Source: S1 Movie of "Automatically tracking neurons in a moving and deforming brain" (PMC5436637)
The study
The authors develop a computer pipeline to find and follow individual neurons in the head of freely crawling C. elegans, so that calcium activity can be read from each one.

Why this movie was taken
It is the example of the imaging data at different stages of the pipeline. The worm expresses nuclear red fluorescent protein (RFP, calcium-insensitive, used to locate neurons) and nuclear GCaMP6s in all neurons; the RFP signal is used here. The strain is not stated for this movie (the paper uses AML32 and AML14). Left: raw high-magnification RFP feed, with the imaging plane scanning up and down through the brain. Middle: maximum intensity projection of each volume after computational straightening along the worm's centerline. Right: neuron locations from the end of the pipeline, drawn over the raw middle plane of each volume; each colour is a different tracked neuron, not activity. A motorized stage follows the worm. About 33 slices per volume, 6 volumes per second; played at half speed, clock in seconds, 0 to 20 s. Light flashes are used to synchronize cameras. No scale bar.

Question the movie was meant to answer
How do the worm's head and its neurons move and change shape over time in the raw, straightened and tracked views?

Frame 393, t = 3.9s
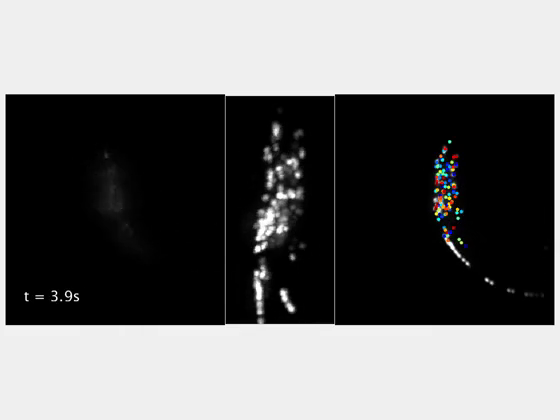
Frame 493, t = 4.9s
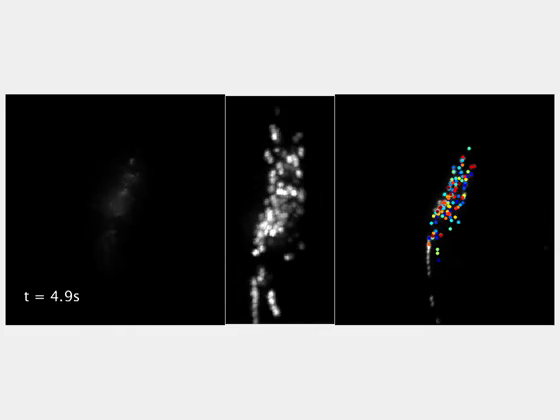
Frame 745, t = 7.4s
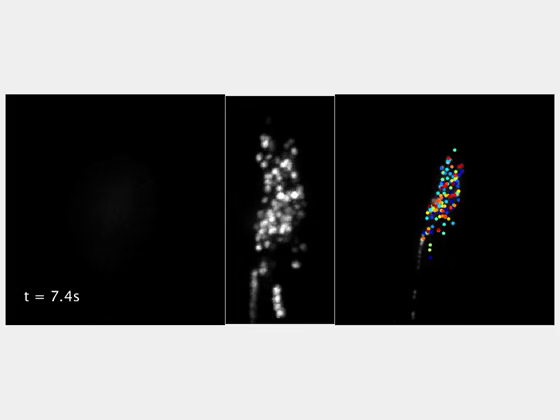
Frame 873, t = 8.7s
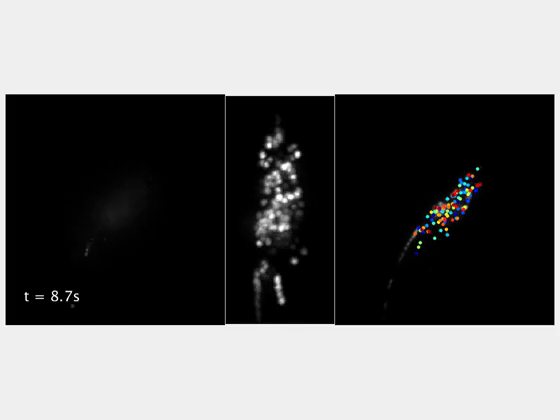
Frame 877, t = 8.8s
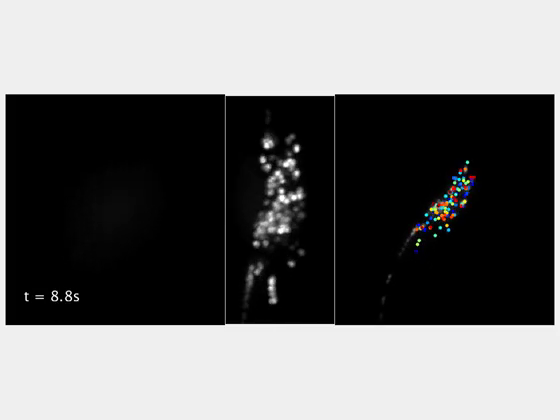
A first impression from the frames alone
Dorsal bends hinge at the neck, whereas ventral bends curl the front of the ganglia. Seen: at ventral swings the nuclei cloud itself arches, most at the nose (1.2, 9.7-9.9, 12.6-12.7, 14.8, 16.8 s). At strong dorsal bends the cloud stays nearly straight and the sharpest curvature lies behind it, at the neck and cord (3.9-4.0, 11.4-11.7, 13.7, 15.9, 17.7, 19.4 s). The two half-cycles therefore do not look like mirror images. The notes describe each bend but not this repeated asymmetry. Established: head and neck muscles have partly separate motor innervation. Inference: ventral swings may begin as a nose flexion that spreads back, while dorsal swings carry the head as a stiffer unit driven by neck muscle. A steady dorsal turn could also add constant neck curvature and imitate this, and dorsal and ventral rest on the cord assignment.

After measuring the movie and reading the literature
Worm head bends alike in both directions
The head of this worm seems to curl at the front when it swings to the belly side and to hinge at the neck when it swings to the back side, but once each region's constant resting bend is removed, no difference between the two swings can be measured in this one animal.

A crawling worm passes alternating dorsal and ventral bends from head to tail. The first reader saw the half-cycles as different: ventral swings curl the ganglia from the nose, dorsal swings leave the ganglia straight and hinge at the neck. The decisive tests, other worms turning ventrally or lying on the other side, cannot be run: there is one movie of one animal.

I fitted a flexible midline to the drawn neurons in all 120 tracked volumes and measured the cord behind. Synthetic bends of either sign are recovered equally. The frames look as described: the ganglia bend more than the neck in 7 of 7 named ventral frames and in 0 of 8 named dorsal frames.

The contrast comes from a constant offset. The nuclei cloud has a ventral arch of about 13 degrees in the reference volume, while neck and cord average 8-12 degrees dorsal. With each region's mean removed, the same frames give ganglia/neck/cord of +30/+20/+15 and -24/-16/-11, and ganglia deviation exceeds neck deviation in 7 of 7 and 6 of 8. Over 7 ventral and 10 dorsal peaks, all 10 dorsal peaks bend the ganglia, and only 4 of 10 carry more neck per ganglia bend than the ventral median. Neck bend against ganglia bend is straight or curves the opposite way to the claim; a transfer of 30% or more would have reversed its sign. Bends reach the neck about 0.2 s after the front ganglia in both directions.

Some measurements are less kind. The interval for the neck-to-ganglia difference is wide ([-0.42, 0.23]); with a late-movie mean the named dorsal frames have a somewhat higher ratio (0.73 vs 0.61, interval including zero); and the late regression departs from perfect symmetry, against the claim. Seven of 8 named dorsal frames also fall 0.16-0.36 s after the dorsal ganglia peak, which may add to the impression.

So the asymmetry is seen raw, and is not found after the reader's own test of subtracting mean curvature. The reader's alternative, a dorsal turn, fits the dorsal drift in heading (about 98 degrees in 0-4 s, 30 in 10-20 s), but that it causes the offset is inferred. Whether the cloud's arch is anatomy or posture, and any muscle mechanism, are untested.

The source paper plots no curvature in any of its seven figures. Head-generated backward waves and gradual turns are already described (PMC3391229; PMC8560089).

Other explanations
1. A true asymmetry (dorsal hinge, ventral front curl), about 0.07. For: raw frames (7 of 7 against 0 of 8); N/G slightly higher dorsally in named frames with the late mean. Against: half-cycle N/G lower dorsally (0.60 vs 0.71), quadratic zero or opposite, equal delays. Injected transfer of 30% or more gives the wrong sign; a smaller one is not excluded.
2. Phase sampling alone, about 0.05. For: 7 of 8 named dorsal frames (6 of 7 volumes) fall 0.16-0.36 s after the dorsal ganglia peak. Against: some ventral frames are also late, and the offsets are enough by themselves. It may add to the impression.
3. Head roll or projection, about 0.05. For: only XY is drawn. Against: cord and dorsal dots stay on the same sides. Not measured.
4. Fit or segmentation artefact, about 0.03. For: some cord angles were outliers and interpolated. Against: both signs recovered equally in synthetic tests.

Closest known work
Nearest opened: PMC3391229 (passages): posture as a curvature wave generated in the head and propagated backward; gradual turns as changes of wave parameters. Same: backward-travelling curvature, turns. Differs: whole-body skeletons, no ganglia, no dorsal-ventral head profile.
PMC8560089 (passages): signed anterior curvature in many worms; bending and unbending times differ. Same: anterior wave. Differs: that asymmetry is temporal, not dorsal hinge against ventral curl.
PMC7014571 (passages): head-casts nested on propagated bends, unilateral SMDD or SMDV activity. Same: partly independent head movement. Differs: no dorsal-ventral shape difference in the passages read.
PMC6010301 (abstract only): SMDD proprioception in head steering, a mechanism lead.
Left as new: nothing established; only the measurement that this worm's ganglia and neck carry opposite mean bends.

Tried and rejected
First cord angles (weighted bins) had outliers at 18.4 and 4.1-4.3 s; replaced with robust line fits and a few interpolated points. Distal cord angle at 11.7-12.3 s is still noisy, so D is secondary. A check counted 9 ventral peaks, two of them weak (one below the mean); a check drops peaks under 10 deg and leaves 7. A check used the previous volume for the 3.9 s frame; corrected in a check. Peak lags in a check (0.48 s ventral, 0.21 s dorsal, p 0.33) suggested a difference that zero crossings did not show (0.18 and 0.20 s). After 7 s a check gave front share 0.54 ventral and 0.64 dorsal (p 0.14), and rear-ganglia amplitude 13.9 vs 10.3 deg (p 0.10): not established, and not the claimed ventral nose curl.

